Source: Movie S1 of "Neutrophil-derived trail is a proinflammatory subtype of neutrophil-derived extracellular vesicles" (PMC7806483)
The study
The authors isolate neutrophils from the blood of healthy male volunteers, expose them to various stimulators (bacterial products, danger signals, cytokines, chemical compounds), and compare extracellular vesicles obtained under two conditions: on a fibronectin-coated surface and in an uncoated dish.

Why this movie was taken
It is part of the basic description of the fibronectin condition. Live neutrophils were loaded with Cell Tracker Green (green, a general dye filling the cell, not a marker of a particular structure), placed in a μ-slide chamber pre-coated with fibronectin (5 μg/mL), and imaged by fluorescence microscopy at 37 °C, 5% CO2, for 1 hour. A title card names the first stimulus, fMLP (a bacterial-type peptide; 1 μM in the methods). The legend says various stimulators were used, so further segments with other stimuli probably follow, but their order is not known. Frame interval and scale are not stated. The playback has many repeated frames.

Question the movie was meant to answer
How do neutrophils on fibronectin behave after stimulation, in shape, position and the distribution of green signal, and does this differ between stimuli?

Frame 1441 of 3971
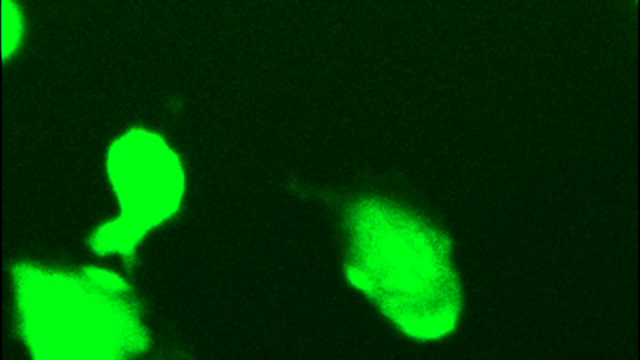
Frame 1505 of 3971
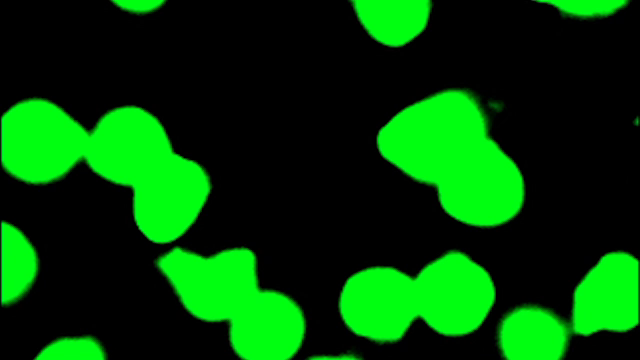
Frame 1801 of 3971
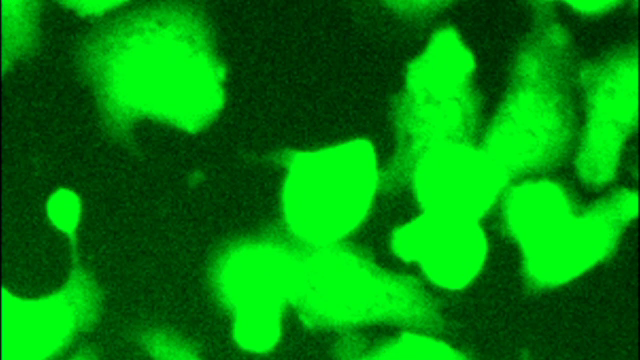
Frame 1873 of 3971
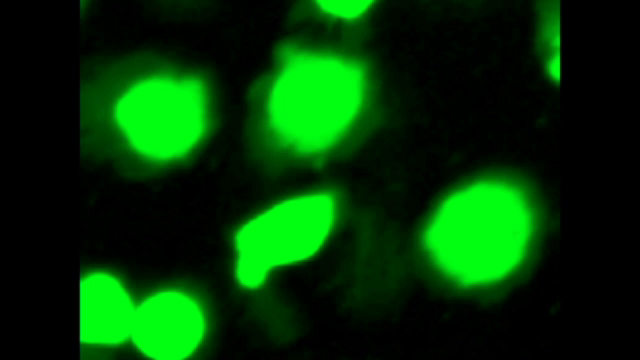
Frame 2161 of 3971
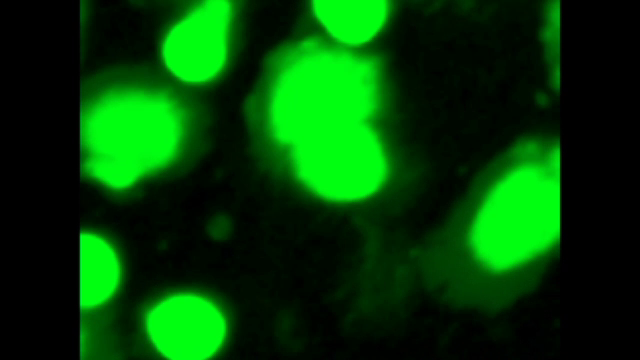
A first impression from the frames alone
A large, still-bright bulb is towed on a thin neck and becomes rounder instead of staying anchored. Seen: the bulb is saturated, far larger than the beads on other tethers, and moves after its cell; between 1701 and 1801 it becomes smaller and rounder while the neck is thin and dim. This differs from the fMLP anchor, which stays fixed. Inference: a detached-looking uropod lobe may be pinching off as a large fragment, or be slowly drained and recovered. If it separates, its size and possibly its organelle content would differ from small vesicles.

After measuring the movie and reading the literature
Neutrophil drags its rear knob on a neck
One white blood cell pulled a rounded rear knob along on a thinning neck that did not break before the clip ended; the knob's fate is unknown, but similar rear knobs in two other cells of the movie merged back into the cell, so ordinary tail stretching and retraction is more likely than shedding of a large fragment.

What could not be tested comes first: the clip ends before the lobe's fate is known, and a single clipped dye cannot show exchange, content or force. This is one cell.

A crawling neutrophil must pull its rear, the uropod, off the surface. On fibronectin the rear often sticks and stretches, and the source paper describes such uropods detaching as trails. Was this cell shedding a much larger piece?

The structure is real. A knob emerges from the left end of the cell by frames 1618-1632 and is joined to it at 1639. It is about 30 px wide against 72-80 px for rounded cells. As the body moves away a neck forms and the lobe follows, 40.7 px up to frame 1695 and about 31 px more to 1800; the field does not drift. The neck dims from 0.79 to 0.21-0.33 of the display range, then holds, always well above background.

The reported shrinkage does not stand as biology. Away from the neck the radius falls 6.5%, a consistent trend, but two immobile round objects in other segments shrink about 5%. The rounding is partly a return, since the lobe was round before it was stretched.

Which way is it heading? After 1702 the gap to the neck base falls from 82 to 66 px, as expected if the rear is being drawn in. Among four cells with rear knobs, in 4 of 11 segments, none was seen to detach: the S100B and TNF-alpha knobs merged with their cells, the IL-4 knob faded into a thin tail, and the HMGB1 one is unresolved. S100B is the best parallel; its waist widened to 22 px before the lobe emptied. Against my reading, the HMGB1 neck never widened, the TNF-alpha neck is broad, and the fMLP cell left its rear bead behind.

I therefore put an attached, retracting uropod at about 75% and later pinching off at about 17%. Neither HMGB1 nor myosin tension is tested as a cause; there is no unstimulated segment. The frames viewed from the uncoated dish show no such lobe.

Uropod retraction by RhoA and myosin is known, and tethered neutrophils with deposited fragments of about 2 um radius are published. Figure 1A has no HMGB1 panel and no towed lobe; Figure S1 gives only migration and vesicle measurements. What is left is one unmarked example, cut short, so interest is low.

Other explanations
1. Pinching off as a large fragment after the clip, about 17%. For: neck fell to about a quarter of the display range; the fMLP bead is left behind; fragments of about 2 um radius from neutrophils are published. Against: 0 of 4 knobs seen to detach; neck level stable after 1744; lobe still following. Missing test: a longer recording.
2. Slow draining of the lobe into the body. Compatible with the best explanation, not demonstrated: the radius drop is 6.5% against about 5% in 2 of 2 immobile controls.
3. A separate small cell or debris stuck to the tail, about 6%. For: the cell lay at the frame edge and overlapped a neighbour before 1639. Against: knob emerges from the cell's outline. Missing test: nuclear or membrane marker.
4. Display artefact: rejected for movement and neck; it can explain most of the shrinkage.
5. HMGB1-specific behaviour: not supported; knobs also with S100B, TNF-alpha and IL-4, one cell each, and no unstimulated segment exists.

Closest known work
Nearest for the retraction reading: PMC3808352 (opened), mouse neutrophils: retraction of the uropod needs filamin-A, RhoA and myosin; without it tails stay stuck and elongate. Nearest for the fragment reading: PMC13694715 (opened), mouse neutrophils in vivo with elongated tethered uropods and deposited spherical fragments of about 2 um average radius; same shape and roughly similar size, but there fragments are deposited, here nothing is seen to detach.
Also opened: PMC7806483 (source; elongated uropods detaching as trails; here no detachment); PMC10431918 (delayed uropod detachment, CD31); PMC9630475 (human neutrophils with uropod retraction defect and nuclear lobes trapped in the rear, a content not testable here); PMC10897202 (trails, migrasomes up to 3 um); PMC13419584 (neutrophil cytoplasts, a different structure).
LEFT AS NEW: only that one human neutrophil on fibronectin towed a lobe of about 0.4 cell diameter on a dimming, unbroken neck. No general claim.

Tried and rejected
Shrinkage as draining: rejected as evidence after 2 of 2 immobile round controls shrank about 5%. Saturated area: includes the neck stub, clipped. Drift: rejected (window shifts on moving cells not used). Noise as a gain measure: inconclusive; the patch test in a check fell on cells. Neck length by the 20-px rule: noisy. First S100B waist by image columns replaced by widths along the lobe-body axis. The fMLP bead measure failed in a check and was rerun in a check. My first report called the last segment unnamed; its title card is IL-4. Searches did not return the original papers on neutrophil trails, cytokineplasts or elongated neutrophil-derived structures, so nothing rests on them. Not possible here: outcome after 1800, photobleaching, markers, myosin inhibition, unstimulated control, real units.

